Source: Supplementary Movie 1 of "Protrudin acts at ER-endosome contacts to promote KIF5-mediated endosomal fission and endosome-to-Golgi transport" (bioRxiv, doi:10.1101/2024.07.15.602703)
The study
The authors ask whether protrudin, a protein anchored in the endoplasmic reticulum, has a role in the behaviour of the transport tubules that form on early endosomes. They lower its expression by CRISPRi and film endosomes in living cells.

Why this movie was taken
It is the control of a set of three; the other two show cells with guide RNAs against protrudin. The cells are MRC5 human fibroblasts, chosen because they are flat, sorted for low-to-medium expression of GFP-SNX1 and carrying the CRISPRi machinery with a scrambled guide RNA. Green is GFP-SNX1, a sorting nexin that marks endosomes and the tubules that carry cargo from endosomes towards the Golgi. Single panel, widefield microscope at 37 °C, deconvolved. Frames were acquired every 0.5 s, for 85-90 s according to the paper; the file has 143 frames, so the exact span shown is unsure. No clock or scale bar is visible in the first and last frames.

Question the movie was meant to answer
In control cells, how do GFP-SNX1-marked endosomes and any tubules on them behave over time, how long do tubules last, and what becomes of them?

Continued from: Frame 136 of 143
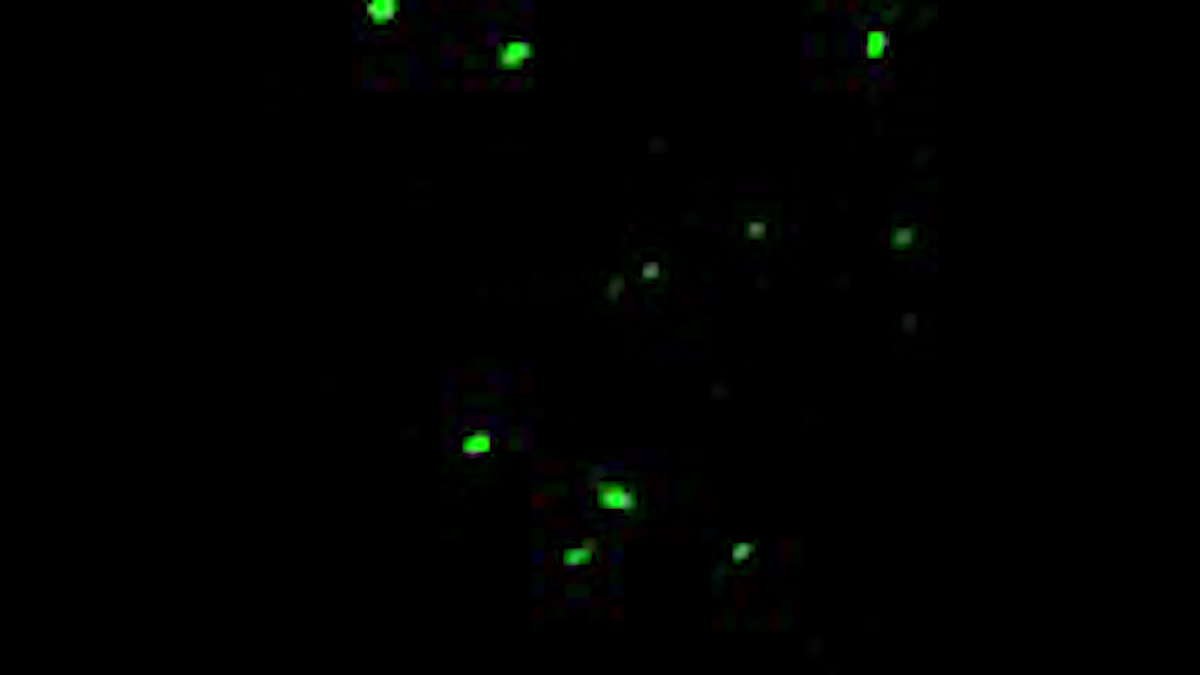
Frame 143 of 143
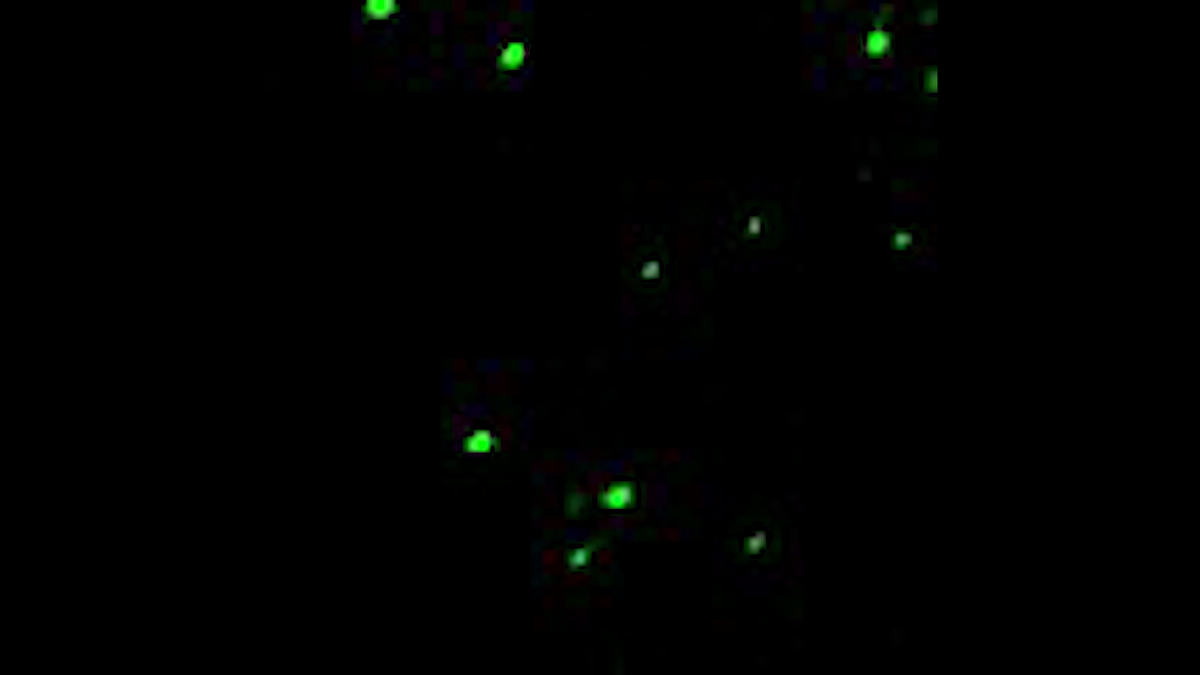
The large lower central endosome may have shed a small carrier as the movie ends. Faint SNX1 signal on its upper side becomes a separate punctum by 1 s, brightens, then moves down past the endosome, dimming and stretching over the last 2 s. Its path follows the endosome's flank rather than a tubule axis, so a passing vesicle is at least as likely as fission.

The rod below, now about 38 s old, reabsorbs the faint spot at its end into one continuous shape within 1 s, then shrinks to a small body with a thin tail, still without established release. The lower-left endosome's carrier fades within 1.5 s without its neighbour brightening: defocus, departure or unresolved fusion all remain possible.

This control cell therefore shows varied fates: projections lost within seconds, an endosome displaced along its own tubule, one convincing scission after about 11 s, a second probable one at the edge of the field, and one connected structure that drew in slowly over more than 35 s. That fits dynamic, repeatable tubulation, but protrudin's role needs comparison with the depleted cells.

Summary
Early endosomes sort cargo by drawing membrane into tubules. SNX1 binds and helps curve this membrane; in other work, motors, actin and ER contacts extend and cut it. In this control fibroblast (about 71 s at 0.5 s per frame), most SNX1 endosomes stay compact and jiggle, with occasional runs, probably on microtubules. Short projections come and go within 1–7 s. The endosome below the large lower central one appears at about 9 s, grows an arm at about 11 s, loses it by 17.5 s next to its large neighbour, regrows one at about 18 s and collapses at that arm's far end by 27 s. From about 32 s a curved structure there shrinks slowly to a rod and stays to the end. The lower-left endosome starts its longest tubule at about 29 s and releases the end at about 40 s. The freed carrier advances by short steps and pauses, covers over half its path in one burst at about 50 s, stops beside the small central endosome at about 51 s and fades near 70 s. A tubulated endosome at the upper-left edge probably divides at about 62 s. Total signal falls by almost half and faint puncta become sparser, probably partly through bleaching, so late dim carriers may be missed.

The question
The movie answers partly. Control endosomes make short, dynamic tubules. Most projections disappear within seconds without a visible fragment, suggesting retraction (frames 29, 33, 36). One tubule lasts about 11 s and is cut: it grows in frames 59–64, stays attached to 80, and is separate from 81; independent travel in frames 84–103 confirms it. A second release is probable (frame 126), since the body shrinks by about a third as the punctum separates. One connected structure lasts about 38 s (frames 66–143) but is clearly tubule-like for only about the first half. The final carrier's fate is unknown, and no delivery toward the Golgi is shown. In earlier work on the same cell type, SNX1 tubules likewise either broke near the base, broke elsewhere or collapsed, and losing spastin prolonged them (PMC5412567). In the two guide-RNA movies of this set much longer relative tubules appear: one stays attached for about 40 s before breaking, another lasts about 20 s and is lost without a clear fragment. That direction fits a protrudin role in fission, but it is a few tubules in one field each. One small field cannot give a typical lifetime, and thin SNX1-poor links are unresolved. The sequence shows no sign of skipped frames; if it nevertheless spans the 85–90 s stated, all times would be about a fifth longer.

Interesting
First, an endosome can shift along its own tubule. Below the large central endosome, the first arm's rear end withdrew into a body near the large neighbour (frames 34–36). The next arm extended back along nearly the same line and its trailing end caught up (frames 38–55), moving the body more than one diameter. Opposing motors on one microtubule could do this. Confidence is moderate for the movement and low for the cause; co-imaging microtubules and blocking dynein or kinesin would test it.

Second, the lower-left tubule had a fluctuating waist for several seconds (frames 65–73), shortened, then divided close to that place (frame 81). Scission may happen at a site prepared beforehand, perhaps an ER crossing, and need more than one attempt. Confidence is moderate for the sequence but low for the cause, since uneven SNX1 coating could mimic a neck. Faster super-resolution imaging with a membrane marker and ER would help.

Third, two carriers lingered beside endosomes without visible fusion: one for about 23 s (frames 29–76), the other for over 16 s (frames 103–136). Tethering or a stalled motor could hold them. Confidence is moderate for the pauses but low for tethering. Tracking against randomised positions, microtubule labelling and tether depletion would discriminate.

